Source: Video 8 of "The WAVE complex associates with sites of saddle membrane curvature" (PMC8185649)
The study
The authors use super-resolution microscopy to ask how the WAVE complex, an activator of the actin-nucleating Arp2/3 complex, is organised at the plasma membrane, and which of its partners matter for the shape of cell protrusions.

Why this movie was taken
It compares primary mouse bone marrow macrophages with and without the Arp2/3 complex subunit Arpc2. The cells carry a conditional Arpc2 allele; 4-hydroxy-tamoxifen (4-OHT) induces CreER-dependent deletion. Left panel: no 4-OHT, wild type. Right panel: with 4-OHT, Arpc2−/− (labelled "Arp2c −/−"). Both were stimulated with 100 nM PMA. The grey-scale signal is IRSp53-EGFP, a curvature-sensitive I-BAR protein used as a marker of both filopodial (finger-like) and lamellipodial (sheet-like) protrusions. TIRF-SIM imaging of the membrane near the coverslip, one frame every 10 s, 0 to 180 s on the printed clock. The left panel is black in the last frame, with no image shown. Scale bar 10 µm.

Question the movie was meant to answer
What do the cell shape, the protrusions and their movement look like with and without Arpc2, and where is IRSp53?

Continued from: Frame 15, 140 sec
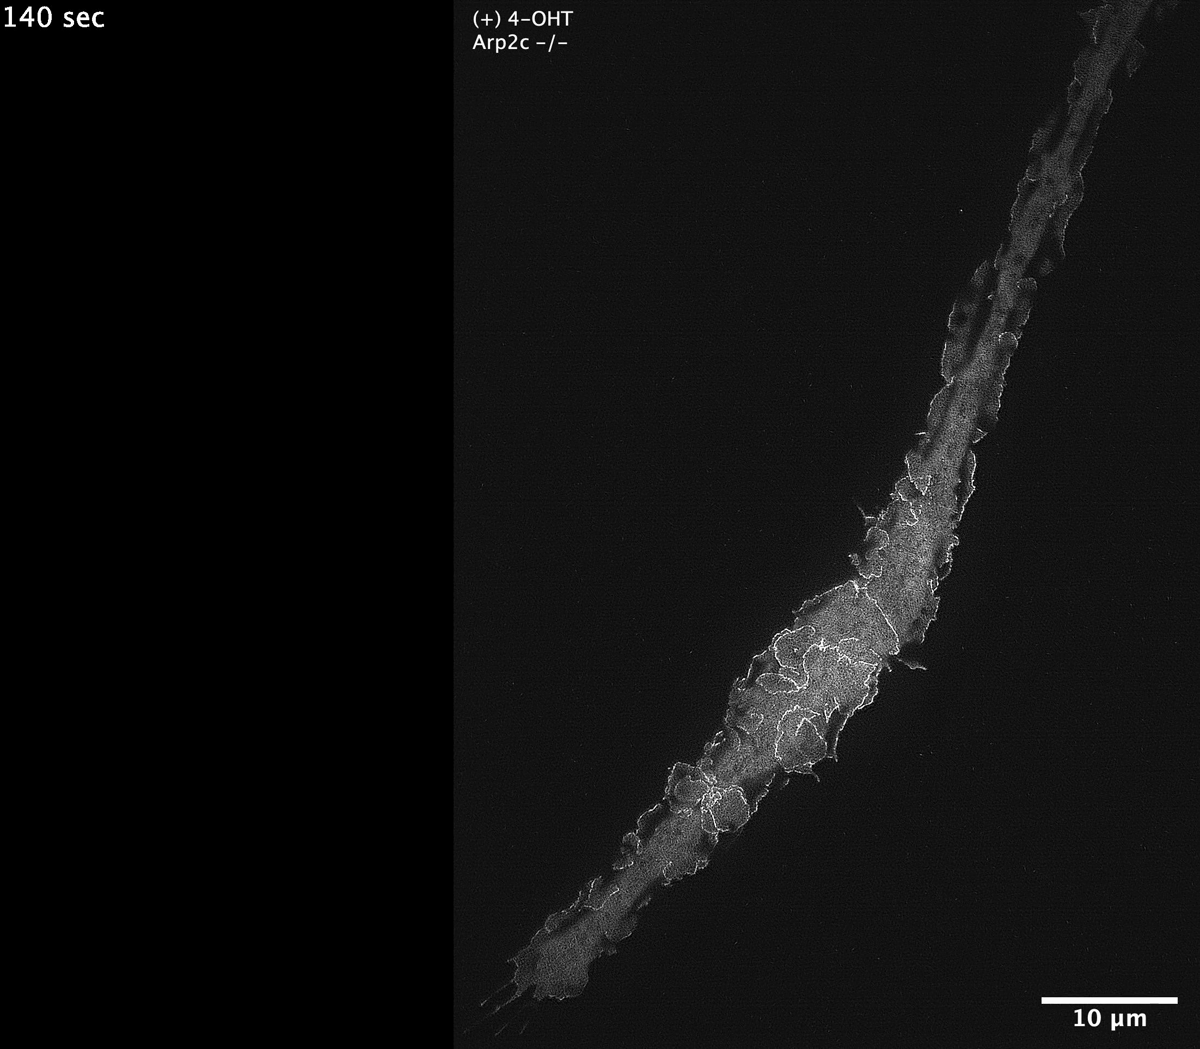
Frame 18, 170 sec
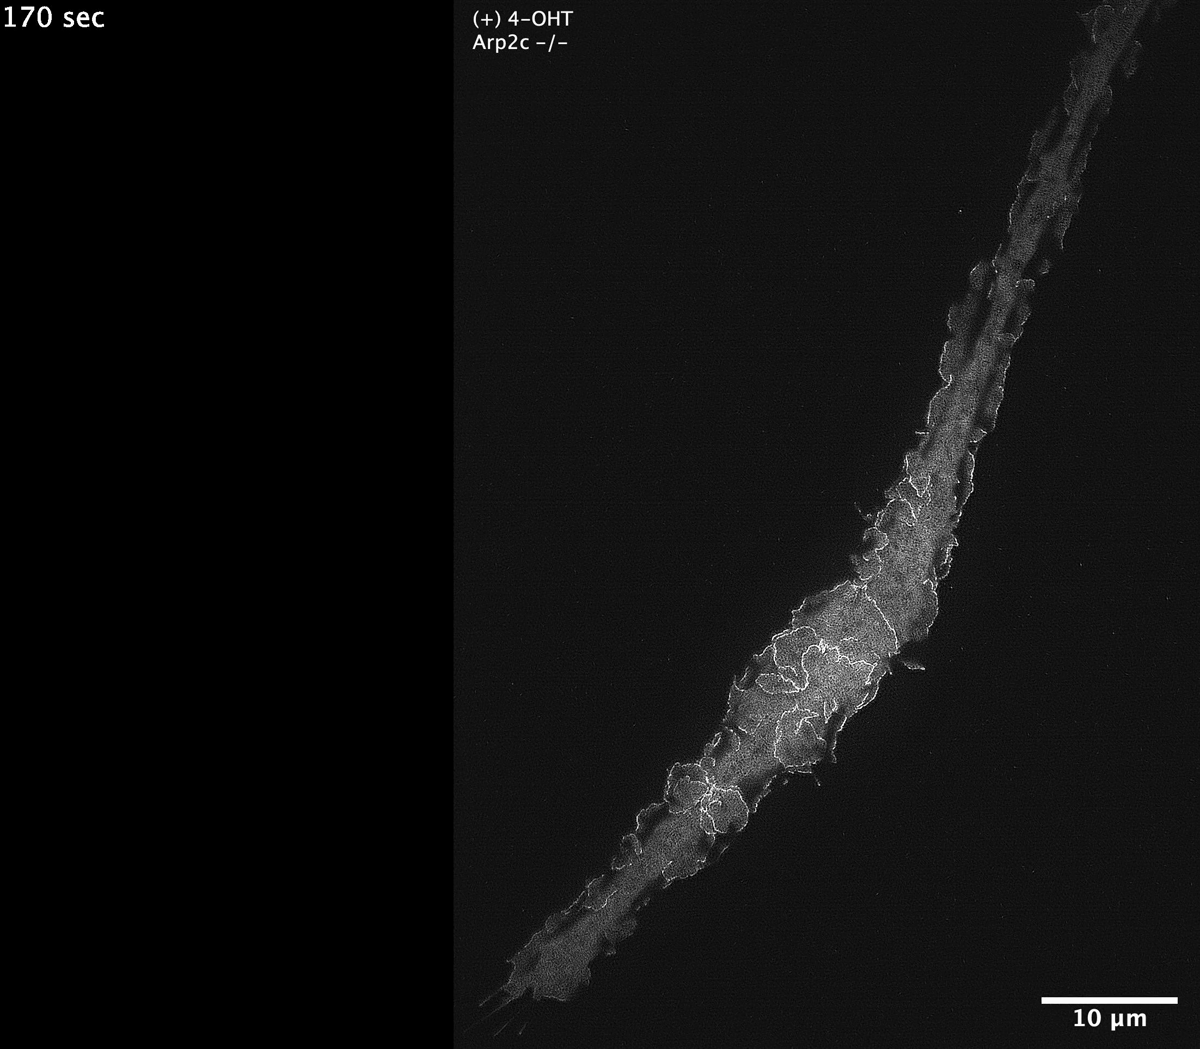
The Arpc2−/− macrophage continues its slow, piecemeal edge remodelling, and still no protrusion grows into a dominant front. On one flank beside the broad middle, the thin spike whose outer part had faded is dimmest at 160 s, but by 170 s a dotted signal again marks it out to more than half its earlier extension. Its outer part therefore more likely dipped out of the TIRF field or lost IRSp53 for a moment than disassembled. On the opposite flank, a jagged stretch of edge fills out into a smoother, rounded lobe, so modest sheet-like growth continues, through linear actin assembly or residual Arpc2.

Within the large rounded lobe, the arched IRSp53 line keeps its crown, while its limb beside the lobe's free border breaks up by 160 s and partly re-forms with a different bend by 170 s. The long line across the cell stays put. Parts of folds are thus reshaped within 10–20 s and others persist for minutes, so my "slowly changing" description was too uniform. Cell length and tip spikes remain nearly unchanged: local activity is not becoming net movement.

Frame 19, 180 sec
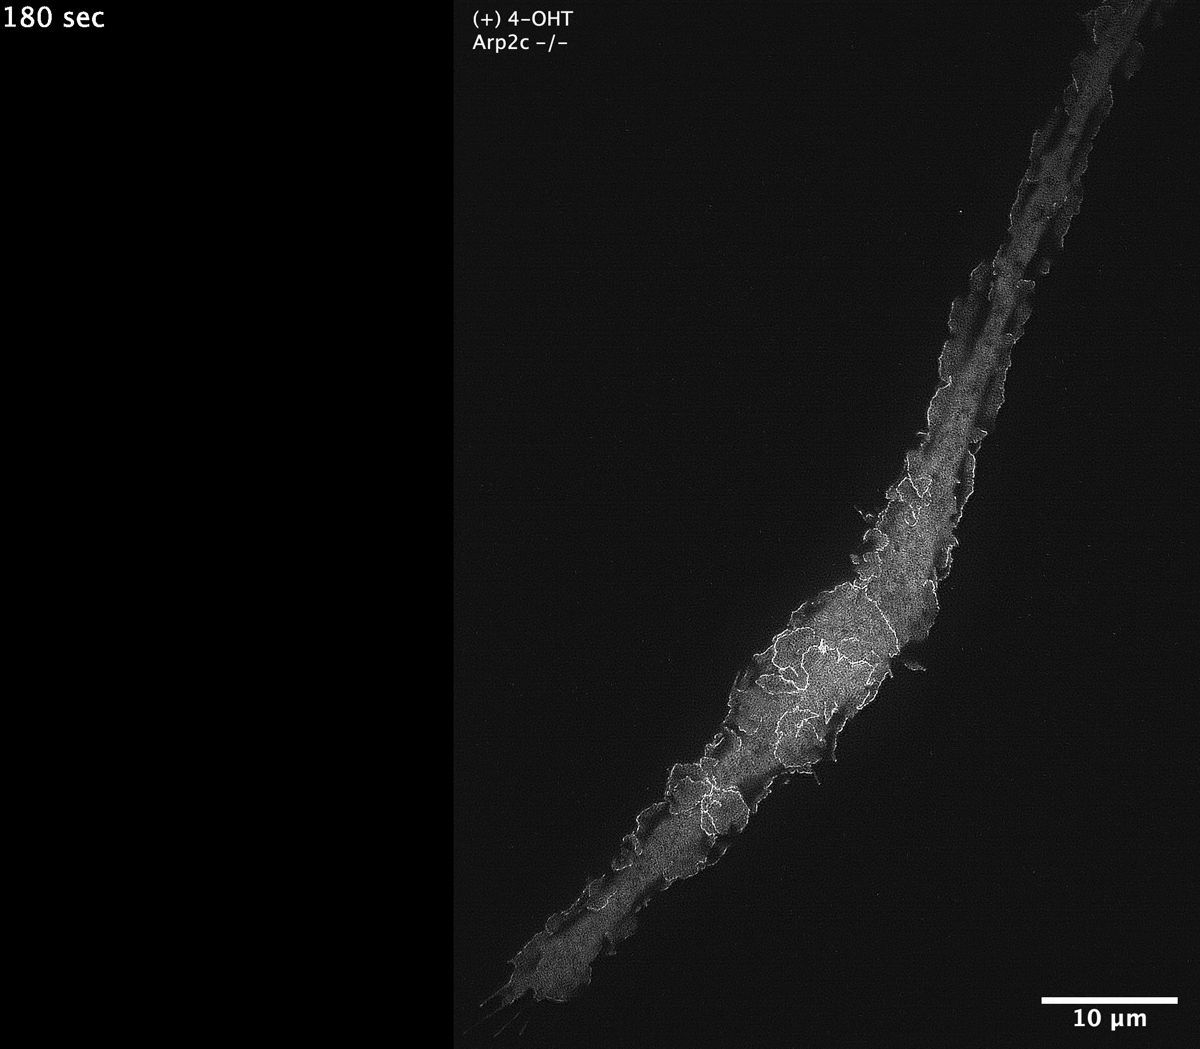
The Arpc2−/− macrophage ends the recording long and without a dominant front, although its contact with the coverslip has grown by roughly 8% since the start. In this last step, a small IRSp53 hook where two paired lobes meet beside the broad middle opens into a line running between them. The large rounded lobe loses IRSp53 from part of its free border while the crown of its inner arch remains. The long transverse line and tip spikes barely move. IRSp53 probably follows changing curvature in these folds, while adhesion and a stable cytoskeleton may hold the overall shape.

The thin flank spike is distinct again at about its length of 170 s, which supports fading rather than loss. The flank lobe that had just filled out keeps its outline, though its IRSp53 border is more beaded, with tiny projections, so its growth has stopped without reversing.

Over the shared 70 s, the wild-type edge swept about twice as much area per micrometre of border and built broader sheets. This pair therefore suggests that Arp2/3 branching speeds and widens sheet expansion but is not needed for IRSp53-lined edges, whether spikes or lobes, unless residual Arpc2 sustains some of them. One cell per condition cannot establish that rule.

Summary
Macrophages normally advance sheets through Rac, WAVE and Arp2/3-branched actin; IRSp53 marks outward-curved membrane whichever actin machinery lies behind it. The wild-type cell, about 33 µm long, kept moving its protrusions around its perimeter. From 0 to 30 s, a flank lobe pushed out about 1 µm while the terminal lamellipodium lost its smooth IRSp53 rim. By 60 s, a wider flank edge had jumped out beside it and the tapered end had spread by almost 2 µm into a fan, absorbing its tip spike. By 70 s, gains and losses nearly balanced, the flank lobe's rim had largely faded and folds had gathered at its base, through edge lifting, retrograde flow or contraction. Its recording then ended.

The Arpc2−/− cell, over 85 µm long, kept its drawn-out shape through 180 s while its contact area grew by roughly 8%. Spikes at its middle lengthened by 30 s, then shortened, and by 90–110 s a continuous IRSp53-lined border had closed across their bases. Another spike grew at 80–130 s, dimmed, and was visible again by 170–180 s; the tip spikes kept their length. Lobes enlarged on the thin arm at 30–80 s, along its far part at 100–140 s and at the tapered tip at 110–140 s. None became a dominant front or visible migration.

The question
This movie answers partly. At 0 s, the wild-type cell is compact with a broad lamellipodium, whereas the Arpc2−/− cell is extremely elongated, with small lobes and spikes. Over 0–70 s, the wild-type edge swept about twice as much area per micrometre of border and built wider sheets; the mutant's remodelling was slower and more local, not absent. In both cells, IRSp53 lines parts of lobe edges, some spikes and internal fold-like lines, so these IRSp53-lined edges remain in the Arpc2−/− cell. IRSp53 at an edge does not by itself predict advance. With one cell per condition, no actin signal and no check of Arpc2 loss here, the differences cannot be firmly assigned to branching.

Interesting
1. The Arpc2−/− cell keeps a long transverse IRSp53 line for 180 s while nearby folds partly reshape within 10–20 s. It could be a stabilised fold or overlapping membrane. I am confident it persists, but unsure what it is. Photobleaching would test IRSp53 exchange; correlative electron microscopy would show the membrane shape.

2. Sheet-like lobes persist and slowly grow in the Arpc2−/− cell, and one sheet edge closes between shortening spikes. In Arp3-deficient fibroblasts, filopodia act as tracks for advancing cytoplasm (PMC7882613). In companion movies of ARP2-null HL-60 cells, sheet-like edges also remain and the WAVE complex still lines the border, whereas a WAVE-null cell is covered in spikes. WAVE may therefore shape sheets partly without Arp2/3; residual Arpc2 or membrane pushed out by pressure are alternatives here. I am moderately confident they are sheets, less so of the cause. Arpc2 and WAVE staining of the same cells, F-actin imaging, WAVE removal in Arpc2−/− macrophages, and formin or myosin inhibition would separate these.

3. The wild-type tapered end gains an IRSp53 rim at 30–40 s, before most of its widening, and has lost much of it by 60 s, before widening stops at 70 s. IRSp53 may help start protrusion more than sustain it, though the edge may simply have lifted or changed curvature. My confidence is low. Faster imaging of IRSp53 with WAVE, plus IRSp53 knockout, would test the order.

